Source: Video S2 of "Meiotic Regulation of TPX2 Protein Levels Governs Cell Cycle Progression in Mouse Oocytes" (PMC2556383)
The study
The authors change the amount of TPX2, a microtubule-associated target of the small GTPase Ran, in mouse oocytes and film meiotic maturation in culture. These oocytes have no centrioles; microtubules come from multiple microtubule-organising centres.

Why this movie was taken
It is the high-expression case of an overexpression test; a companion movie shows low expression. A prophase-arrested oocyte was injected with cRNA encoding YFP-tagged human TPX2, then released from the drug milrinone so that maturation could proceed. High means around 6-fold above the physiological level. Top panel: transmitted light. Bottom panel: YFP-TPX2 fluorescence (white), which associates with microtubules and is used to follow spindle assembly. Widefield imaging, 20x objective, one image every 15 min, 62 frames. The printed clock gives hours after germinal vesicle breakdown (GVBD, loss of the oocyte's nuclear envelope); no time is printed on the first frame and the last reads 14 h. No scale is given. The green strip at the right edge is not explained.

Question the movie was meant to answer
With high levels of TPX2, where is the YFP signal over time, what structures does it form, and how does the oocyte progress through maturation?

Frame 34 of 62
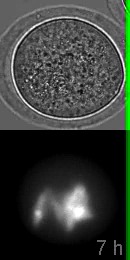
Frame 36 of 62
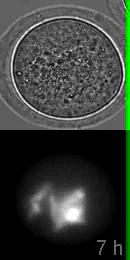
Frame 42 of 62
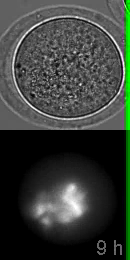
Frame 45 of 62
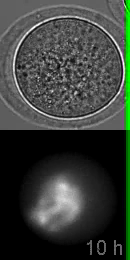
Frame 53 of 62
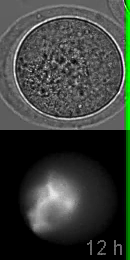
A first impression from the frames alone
Near the expected time of anaphase the array switches from sharp and focal to broad and diffuse, without division. Seen: for several hours the array has a saturated focus and narrow projections. Between 9.25 and 9.75 h it becomes a broad looped body, peaks are no longer saturated, and the haze outlining the oocyte is clearly present. It never regains a comparable focus, although TPX2 keeps being reshaped and its total signal does not fall. The low-dose companion extrudes its polar body at about 8 h, so the change comes shortly after the normal time. Inference: the meiotic clock may partly advance, with lower CDK1 or Aurora A activity at poles or partial APC/C activation, while division fails. Alternatively, continuing synthesis may exceed microtubule binding capacity, or the array may have moved out of focus.

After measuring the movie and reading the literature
Blocked egg's TPX2 array loses its bright foci
In one undividing mouse egg with too much TPX2, the tangled TPX2-marked array spreads into a broad loop over about 1.5 hours and stays broad without any step in cytoplasmic TPX2, and nothing in the movie tests whether the cell-cycle clock advanced.

The tests that could decide the cause do not exist here: no z stack, tubulin, chromosome or cyclin reporter, and only one high-dose oocyte was filmed. What follows is one case (1 of 1), with the cause untested.

An oocyte loaded with YFP-TPX2 builds a multipolar array and does not divide. Late in the movie the array changes from bright foci with narrow arms to a broad loop, and the first reader asked whether the meiotic clock had partly advanced.

The change is real. Saturated pixels vanish by frame 43, fine contrast falls 43% between frames 40 and 46, the area holding half the signal grows 29%, and focus does not return by frame 62. Arms merge and turn at the same time. Uniform blurring matches the contrast loss but not the spread, and bright-field texture over the array is unchanged, although it softens at one edge. Tilt of a thick array remains possible.

The haze part fails. Haze climbs gradually from envelope breakdown and stays at 18-19 grey levels through the transition, with the above-haze fraction near 0.7. It is visible from frame 6 and in Figure 2C from 1 h. TPX2 is rearranged within the array, with no measurable net release.

The clock reading cannot be decided. Against it, the array was also broad and unsaturated at 2 h, with equally large single-frame contrast drops at frames 9 and 15; there is no cortical change; and a TPX2-depleted oocyte carrying truncated TPX2 (S8) loses 43% of fine contrast at about 5 h, although it keeps saturated foci and is only a partial analogue. For it, both dividing oocytes measured (2 of 2) briefly disperse TPX2 around division (S1 -32%, S7 -25%), but they recover within one or two frames, and counted from envelope breakdown this event lags low-dose anaphase by about 5-8 frames. Absolute time is insecure: Figure 2C labels as 12 h an image matching frame 43, which the movie dates 9.5 h. Against my own reading, an equally large rearrangement at frames 32-36 did not lower contrast.

The paper reports the block and the multipolar arrays. Its 12 h panel catches the start of the change without comment, and cyclin B1 was followed only after depletion. Excess TPX2 is known to prolong a prometaphase-like state in somatic cells.

I favour late remodelling and spreading of an undivided array, probably with tilt (50%); defocus or tilt alone 25%, clock advance 17%.

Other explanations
1. Defocus or tilt of the array alone, about 25%. FOR: blurring f40 with sigma 3 px reproduces the contrast (0.065 vs 0.068); total signal is nearly conserved; bright-field texture at the right edge softens (12.7 to 11.1). AGAINST: the same blur gives a half-peak area of 1180 px against 1530-1600 observed; texture over the array is unchanged (16.4 to 16.6); shape clearly changes. A uniform stage shift is unlikely; tilt is untested (no z stack).

2. Partial advance of the meiotic clock (CDK1/Aurora A fall, partial APC/C), about 17%. Needed tests (cyclin B1, securin, chromosomes at high dose) were not done by the authors. FOR: counted from GVBD it comes about 5-8 frames after low-dose anaphase (S1 f31-33; S2 f41-46 with GVBD at f5); TPX2 disperses transiently around division in 2 of 2 dividing oocytes (S1, S7). AGAINST: those recover within 1-2 frames, S2 does not in 16 frames; no cortical change; n=1. Fig 3B shows cyclin B1 rising steadily in TPX2-depleted, meiosis I-blocked oocytes, a different perturbation.

3. Synthesis exceeding microtubule binding capacity, about 5%. Predicts a higher haze fraction; it is flat through f40-48, though haze does reach 22 at f49.

4. Late decline or phototoxicity, about 3%. Signal flat from f52 and the rim softens gradually, but the change begins earlier.

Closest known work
Nearest opened: PMC2556383 (source) - same oocyte, meiosis I block, multipolar arrays. What is left as new is only a timed, measured loss of foci without a haze step, in one oocyte. PMC7072206 (opened, passages): excess TPX2 in RPE-1 cells gives spindle defects, a prolonged prometaphase-like state and hyper-stable telophase microtubules; same perturbation, somatic cells, no focal-to-diffuse switch in the passages read. PMC9769001 (opened, passages): TPX2 depletion in mouse oocytes gives meiosis I arrest; only cites the source for overexpression in the passages read. PMC3220673 (opened, passages): one bivalent keeps the checkpoint active; cytoplasm without chromosomes degrades cyclin B1 about 2-3 h earlier; bears on the clock question, no TPX2. Abstract only: PMC8586017 (CENP-V loss: metaphase I arrest, multipolar and unfocused poles, similar end state, different cause); PMC6168559 (Cdk1 inactivation induces anaphase and spindle migration); PMC4501430 (normal MTOC fragmentation). None found describing this transition.

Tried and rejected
Saturation as sole cause: at most 87 clipped pixels in f26-42, and contrast falls on after clipping ends. Bleaching: total rises, then is flat. Stage focus loss: texture over the array unchanged, though the right edge softens. Duplicated frames: none, label changes every 4 frames. Uniform blur: matches contrast, not area. Haze step: none. Outline change: none. My first haze estimate used too low a percentile and was replaced by a distance-masked median. Corrected on re-check: my first report used S8 as a close analogue and said S7 showed no change; S8 in fact keeps saturated foci and S7 has a transient 25% dip at about 8 h. Both corrections weaken my reading and I lowered it from 60 to 50%. Seven literature searches found no description of this transition.

